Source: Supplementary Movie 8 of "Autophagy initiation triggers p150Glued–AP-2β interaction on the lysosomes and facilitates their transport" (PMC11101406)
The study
The authors ask whether inhibiting the kinase mTORC1, for example with rapamycin, affects how the adaptor complex AP-2 associates with dynactin, a partner of the motor dynein, in neurons and non-neuronal cells, and what this means for organelle transport.

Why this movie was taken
It belongs to a set (Movies 5-8) following a possible cargo, the receptor TrkB, together with AP-2β in axons of cultured rat hippocampal neurons. Neurons were co-transfected on about day 5 in vitro with TrkB-GFP (presumably green) and mCherry-AP-2β (presumably red), and imaged live about two days later by spinning disc confocal microscopy after 2 h in 0.1% DMSO or 100 nM rapamycin. File order suggests this is a rapamycin-treated cell, but no label confirms it. A single narrow strip along a neuronal process is shown. The methods give 1 s between frames for 3 min, but this file has 252 frames, so its timing is uncertain. Scale and the direction of the cell body are not given.

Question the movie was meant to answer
Where are TrkB and AP-2β in the axon, do their signals coincide, and do the labelled objects move?

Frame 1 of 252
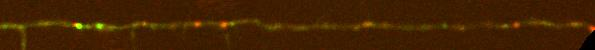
This is a stretch of hippocampal axon, a thin cable in which receptors travel between distal membrane and soma. TrkB, the BDNF receptor, is delivered outward in kinesin-driven vesicles. After endocytosis, it can return in signalling endosomes or autophagosome-related carriers pulled by dynein with its partner dynactin. AP-2 is best known for gathering cargo into clathrin-coated pits, but in other neurons AP-2 binds dynactin's p150 subunit and rides on retrograde TrkB-containing autophagosomes (PMC5385568). The experiment asks whether AP-2β shares carriers with TrkB and moves with them, probably here with mTORC1 inhibited by rapamycin. The companion full-field movie of the same axon shows it running past the TrkB pair to a large bright mass of cell body and processes, so the TrkB pair very probably marks the soma side and the cropped end the distal side.

At the start, TrkB-GFP is concentrated in two bright, closely spaced organelles near a thin side branch, probably holding many receptors. The larger one, nearer the soma, also gives a strong AP-2β signal at the same spot; the smaller gives much less for its TrkB. Several other puncta farther along are dominated by AP-2β, and one or two weaker ones carry both. The proteins therefore overlap only partly. Both also fill the shaft dimly; this could be surface receptor, small unresolved vesicles and cytosolic adaptor, so overlap there says little about binding. AP-2β puncta could be stationary coated pits or moving carriers, and a single frame cannot separate these; sustained joint movement would be the stronger evidence.

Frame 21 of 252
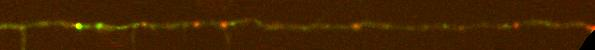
One mid-axon carrier makes a short, halting move toward the soma while most of its neighbours stay put. An AP-2β punctum with some TrkB signal lingers and wavers until about frame 10, then shifts a few punctum widths along the shaft toward the two bright TrkB organelles. By frame 18 it reaches a spot where a weaker punctum already sat, and the two can no longer be separated. A lone displacement along the axon fits a motor-driven organelle better than a coated pit fixed in the membrane, and its direction fits dynein, though no motor is labelled. The wait before the run could reflect tethering or opposing motors.

Both signals overlap during the shift, which hints at a shared carrier, but AP-2β dominates on arrival, so TrkB may be only a minor or transient companion. Near the distal end, a small punctum carrying both signals also steps somaward over the first few frames and then fades into the shaft. The bright TrkB organelles and the other strong AP-2β puncta hold position, consistent with docked organelles or, for AP-2β, endocytic sites.

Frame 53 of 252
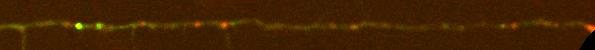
A small carrier leaves the mid-axon spot where the earlier one had stopped and goes on toward the soma. From about frame 26 a weaker punctum stands apart from the AP-2β punctum there and creeps toward the two bright TrkB organelles until about frame 48, then barely moves to frame 53, while the punctum left behind hardly shifts. The path continues the earlier carrier's at nearly the same slope, so the original carrier has most likely slid past a docked neighbour, although a split-off piece cannot be excluded. It carries AP-2β with some TrkB signal, modest support for a shared carrier. Slow progress of this kind probably reflects brief dynein engagement alternating with tethering or opposing motors.

Traffic also runs the other way: a faint TrkB signal beyond the bright pair spreads past the first side branch and away from the soma between about frames 20 and 38, as expected for small kinesin-driven vesicles, with little AP-2β to match. The bright TrkB organelles and most strong AP-2β puncta stay in place. At the cropped distal end, AP-2β-rich material reaches slightly farther into view, too incomplete to call transport.

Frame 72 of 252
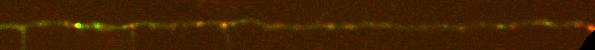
A second AP-2β carrier now creeps along the axon toward the bright TrkB organelles and the soma, the same direction as the mid-axon carrier. It starts just beyond a thin side branch, moves mainly between frames 54 and 68, then slows at the branch base. Nearby strong AP-2β puncta hardly shift, so axon drift does not explain it. The slow approach and halt suggest intermittent motor pulling, perhaps hindered where microtubules or membrane are rearranged at the branch, though this is a guess. Its TrkB signal is weak and hard to separate from the shaft, so it adds little evidence for a shared carrier.

As it waits, a small TrkB vesicle with little AP-2β approaches the branch from the other side, moving away from the soma from about frame 67 and reaching the carrier by frame 72. It runs several times faster than the AP-2β carriers, as expected for kinesin-driven delivery. At the distal end, a small AP-2β punctum pulls out of the bright mass between frames 56 and 60, then holds its new position, dimmer at frame 72 but still present. Having moved there, it is more likely an organelle than a coated pit. The smaller bright TrkB organelle broadens and dims a little around frames 70 to 73, possibly from a focus change; neither bright TrkB organelle leaves its site.

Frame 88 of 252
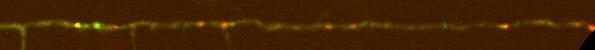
Two AP-2β carriers advance toward the soma, and one meets a TrkB-rich organelle. Near the distal end, an AP-2β punctum closes on its TrkB-rich neighbour, mostly between frames 75 and 83, and brightens sharply after frame 80. By frame 88 the TrkB signal has shifted toward it and the two partly overlap. This could be docking, fusion or two organelles passing too close to resolve. The brightening could mean AP-2β recruitment, clustering of AP-2β-bearing organelles or a return to focus. Because the signals began apart, their overlap now does not show that they have been travelling on one carrier.

The carrier that had slowed at the branch base resumes at frames 74 to 75, just as the outward-moving TrkB vesicle passes it and runs on away from the soma. The branch was therefore a pause, not an endpoint; the two organelles cross without either taking the other along, perhaps on separate microtubules. The carrier then creeps on until about frame 85, with some TrkB signal not clearly above the shaft's. From about frame 84 a faint TrkB body separates from the larger bright TrkB organelle toward the smaller one, although the two bright organelles and the strong AP-2β puncta between the branches stay in place.

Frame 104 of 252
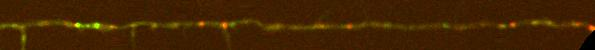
The AP-2β carrier near the distal end separates from the TrkB-rich organelle it had just met, so their overlap was a passing contact rather than stable fusion or a shared carrier. They are apart by frame 91. The AP-2β punctum then moves away from the soma, mainly until frame 96, and stops, reversing its earlier approach. Such a reversal fits an organelle whose opposing motors alternate, or one pulled back by a tether, better than a fixed coated pit. The TrkB-rich organelle, which keeps some AP-2β signal, lags and then edges after it around frame 101 without rejoining it.

In mid-axon, the small carrier creeps on toward the soma while its AP-2β signal weakens and spreads, leaving only a faint smear by frame 104. AP-2β may be dissociating, or the carrier may be splitting or leaving focus. Its AP-2β-rich neighbour shifts slightly the same way. The bright TrkB pair stays docked, but the faint TrkB body released between its members creeps outward, a compact spot partway across by frames 92 to 104. TrkB membrane thus seems to be exchanged locally even while the large organelles are still.

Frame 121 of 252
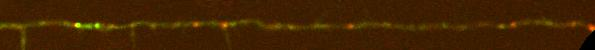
The mid-axon carrier makes its clearest run so far, travelling toward the soma mainly between frames 105 and 113, then nearly stopping. It regains a compact AP-2β signal at frame 107, so the smear at frame 104 was not lasting loss of AP-2β, and defocus or brief stretching fits better. TrkB signal accompanies AP-2β during the run and at the new stop, strengthening the case for a shared carrier moved by dynein, though the shaft's own TrkB limits certainty. The slight separation of the two signals mid-run could come from sequential channel capture. A sustained run after creeping suggests that motors engaged more effectively or a tether let go.

Between the branches, a strong AP-2β punctum that had held its place shifts the same way after frame 115, while its neighbour at the branch stays. It is therefore probably a paused organelle rather than a fixed coated pit. Within the docked TrkB pair, the faint third body reaches the smaller organelle around frame 106, then draws back and spreads between the two, so it shuttles rather than fusing on contact. The two bright organelles themselves remain docked.

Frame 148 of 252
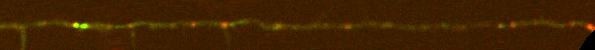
An AP-2β carrier reaches the docked TrkB group, and the smaller bright TrkB organelle then starts to travel toward the soma. The carrier that had paused at the branch leaves its latest resting place around frame 123, lies against the distal side of the smaller organelle at frame 125 and is no longer separate by about frame 131. The TrkB organelle, still until then, sets off around frames 132 to 135 and closes on the larger one by frame 148. Its AP-2β signal relative to TrkB rises by about a fifth between frames 131 and 140, then falls back as the bodies crowd together. The sequence fits an AP-2β carrier docking and bringing or engaging dynein, but a passing carrier and a chance release of a tether could look the same. Ahead, the spread TrkB signal condenses into a compact third body by frame 125, settles beside the larger organelle and forms one elongated body with the smaller one by frame 148, by fusion or by close packing below the resolution limit. The larger organelle keeps its own strong AP-2β signal and hardly moves.

The mid-axon carrier advances again, bearing both signals, and merges with a brighter patch of axon by frame 130, where it stops. Most AP-2β-rich puncta barely shift.

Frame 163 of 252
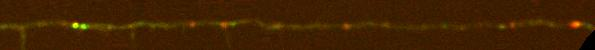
A large AP-2β-rich carrier now pulls out of the mass at the cropped distal end and travels toward the soma. It barely moves until frame 151, then advances steadily to frame 163, bringing its whole body into view. At least part of that mass is therefore mobile, probably an endosome or autophagosome, or a cluster of them, rather than a coated pit, and its direction fits dynein. From frame 158 TrkB overlaps its trailing half, while AP-2β dominates the front. They may share a compound organelle, but sequential channel capture could also offset the signals. A separate TrkB-rich patch trails behind, and the carrier closes on a weak AP-2β punctum ahead, so some overlap may be chance crowding.

The TrkB bodies press together around frames 153 to 155, then resolve again as two puncta by frame 158, favouring contact over complete fusion. The one nearer the soma keeps a strong AP-2β signal at its own position, as it has throughout, so AP-2β stays on or against that TrkB organelle, though the image cannot show which. The AP-2β puncta between the branches stay put.

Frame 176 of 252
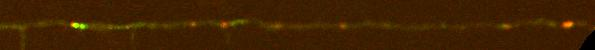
The large AP-2β carrier keeps its TrkB signal while it moves, making it the best candidate so far for a shared carrier. Its TrkB signal relative to AP-2β rises as it comes fully into view and then holds, and was so low at first that spill-over from AP-2β alone cannot account for it. It creeps toward the soma until about frame 172, then nearly halts. TrkB stays mainly in its trailing half even after it slows, so sequential channel capture alone does not explain the offset; two organelles held together, or separate domains of one, are likelier. The TrkB patch behind it catches up by frame 172 and is no longer distinct at frame 174, when the carrier's rear is richer in TrkB. Fusion or docking is possible, but so is loss of focus.

Nearby, the AP-2β punctum that had parted from its TrkB-rich neighbour closes on it again, overlapping by frame 176. Such repeated contact suggests tethering or shared tracks, not stable fusion. On the soma-side TrkB body, the strong AP-2β signal shifts from frame 169 toward the edge facing the soma, while the mid-axon AP-2β puncta scarcely advance.

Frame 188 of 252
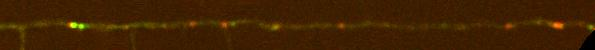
The large AP-2β carrier resumes its advance toward the TrkB pair and shows that it is probably a composite of at least two loosely joined organelles. After barely moving until frame 178, it stretches along the axon by frame 180, with AP-2β extending ahead of a compact TrkB-rich rear. By frames 184 to 186 a weaker body carrying both signals leads and an AP-2β-rich body follows; by frame 188 they are compact again. TrkB is therefore not fixed in the trailing half, as I had suggested. Organelles sliding past one another, pulled unevenly by motors, would explain this, though sequential channel capture could exaggerate the brief separation at frame 180.

Behind it, another TrkB-rich punctum appears at the cropped end by frame 184. The nearby smaller AP-2β punctum loses most of its TrkB overlap by frame 188, again favouring transient contact. The TrkB pair creeps slightly the prevailing way, AP-2β edging its outer member through most of the interval: more persistent association, but not proof of a shared carrier.

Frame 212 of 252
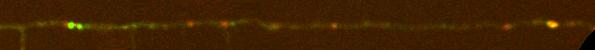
A second, TrkB-rich organelle catches up with the large AP-2β carrier and merges its signal with it. The TrkB-rich punctum that had appeared at the distal end travels steadily toward the soma, passes a weak AP-2β punctum that stays behind, and lies just behind the carrier at frame 200. By frame 204 it is no longer separate, and TrkB signal at the carrier has jumped by about half while AP-2β hardly changes. The carrier has nearly stalled since frame 190 and already held a steady TrkB signal of its own, so only the extra TrkB comes from this arrival. Fusion or docking fits, but the organelle may be passing: by frame 212 the carrier lengthens again, with a weak TrkB fringe at its front.

The smaller AP-2β punctum ahead steps forward by frame 192 and then slips partly back, as expected for opposing motors or a tether. In mid-axon, the AP-2β-rich punctum that the earlier carrier had left behind makes a similar step around frame 190 and largely holds it. The TrkB body nearer the soma edges forward and loses almost a third of its AP-2β signal between frames 202 and 214, leaving a thin AP-2β fringe on its soma-facing edge. AP-2β is therefore separating from this TrkB organelle after a long association.

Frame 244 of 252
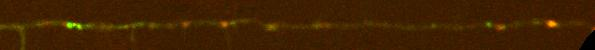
A TrkB-rich organelle leaves the front of the stalled large AP-2β carrier and overtakes the smaller AP-2β punctum, so TrkB here travels toward the soma independently of both. It emerges around frame 217, stands clear by 223, coincides with the smaller punctum at 233, then reappears beyond it at 239 and is separate by 244. This is probably the organelle that reached the large carrier earlier, because TrkB signal at the carrier falls back close to its level before that arrival: the organelle passed through, and the carrier keeps the TrkB it already had. Its progress slows near the smaller punctum, perhaps because of crowding or a brief tether. The AP-2β punctum barely follows, so their strong momentary overlap does not demonstrate a shared carrier.

At the other end, a weak AP-2β punctum does the reverse: it leaves the soma-facing edge of the TrkB pair from about frame 215 and moves toward the soma until about frame 228, with little TrkB. AP-2β has thus parted from a TrkB organelle that stays docked. Meanwhile, another weak AP-2β punctum drifts into the large carrier's rear. The mid-axon AP-2β-rich punctum creeps somaward and spreads, a faint TrkB punctum ahead of it and an AP-2β punctum between the branches step the same way after about frame 226.

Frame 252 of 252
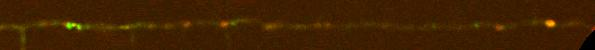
The TrkB-rich organelle pulls farther ahead of the smaller AP-2β punctum and then pauses, confirming that the two do not travel together. It moves somaward mainly between frames 244 and 247, and then holds a new position with a weaker signal, which may be defocus. The AP-2β punctum it overtook stays in place. In mid-axon, the spread AP-2β-rich punctum comes apart: a faint, TrkB-dominated piece moves off toward the soma by frame 248, leaving AP-2β-dominated spots behind. This is another case of the two signals parting, although the piece is dim.

The large AP-2β carrier barely advances but rounds up, and TrkB overlaps most of it to the end at a nearly steady level. It therefore probably holds TrkB of its own, although unresolved neighbours could contribute.

The TrkB pair remains docked, with only a thin AP-2β fringe on its soma-facing edge. Overall, this axon shows stop-and-go transport of its larger organelles mostly toward the soma, as dynein would drive it, with TrkB and AP-2β sharing some carriers and parting on others. No motor is labelled and one cell cannot be compared fairly with a control, so neither a role for dynactin nor a rapamycin effect can be inferred.

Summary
In axons, TrkB travels in membrane carriers pulled along microtubules by motors. AP-2 gathers endocytic cargo and, in other neurons, binds dynactin and rides on retrograde TrkB-containing autophagosomes; AP-2 carriers there move retrogradely about three times as often as anterogradely (PMC5385568). Here the larger organelles pause for long periods and make short steps, mostly toward the soma, whose side is known from the companion full-field movie of the same axon. Faint, faster TrkB vesicles run outward, one crossing an AP-2β carrier at a branch base at frames 72 to 76. The mid-axon AP-2β carrier, with some TrkB, shifts from frame 10, runs most clearly at frames 105 to 113, and stops by frame 130. The carrier from the branch base reaches the smaller docked TrkB organelle by about frame 131, and that organelle then moves to the larger one by frame 148. A large AP-2β-rich carrier emerges from frame 151 and advances in bursts until about frame 190. A TrkB-rich organelle reaches it around frame 202, probably reappears ahead by frame 223 and overtakes a smaller AP-2β punctum by frame 244. The TrkB organelle nearer the soma loses much of a long-held AP-2β signal after frame 202, and an AP-2β punctum leaves it from about frame 215. Intermittent dynein engagement, opposing motors or tethers could explain the stop-and-go behaviour.

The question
Partly answered. TrkB and AP-2β both occupy discrete puncta and a dim signal along the shaft, and coincide only in part. Both kinds move, with long pauses and mostly retrogradely. Association is best supported by the large carrier, which keeps TrkB from frame 158 to the end, by the mid-axon carrier (frames 105 to 130), and by the soma-side TrkB organelle, which holds AP-2β for about 200 frames while nearly still. Channel delay and unresolved neighbours remain possible. Other overlaps were only encounters: frames 83 to 91 and 202 to 244 show the partners separating. The movie therefore supports some shared carriers, not a general association. It cannot show AP-2 binding dynactin or which motor pulls. The companion strip of another axon, possibly the vehicle control, shows longer uninterrupted runs by small carriers and movement both ways, but one unlabelled axon each cannot establish a rapamycin effect.

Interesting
First, TrkB-rich and AP-2β-rich organelles meet and part repeatedly (frames 80 to 91, 200 to 244). TrkB signal at the large carrier rises by about half and returns nearly to its earlier level, so that organelle most likely passed by without leaving much behind. Simultaneous two-channel super-resolution imaging with photoactivatable TrkB would test for exchange.

Second, a docked TrkB organelle starts moving toward the soma just after an AP-2β carrier reaches it (frames 123 to 148). The order of events is clear, but a causal link is speculative from one case. Counting departures after AP-2β arrival in many axons, with and without an AP-2 mutant that cannot bind dynactin, would test it.

Third, the large carrier stretches, changes its internal order and becomes compact again (frames 178 to 188), as if loosely joined organelles were pulled unevenly. I am moderately confident that it is composite. LC3 and endosome markers, followed by correlative electron microscopy, could identify it; acute dynein or kinesin inhibition would test the pulling.

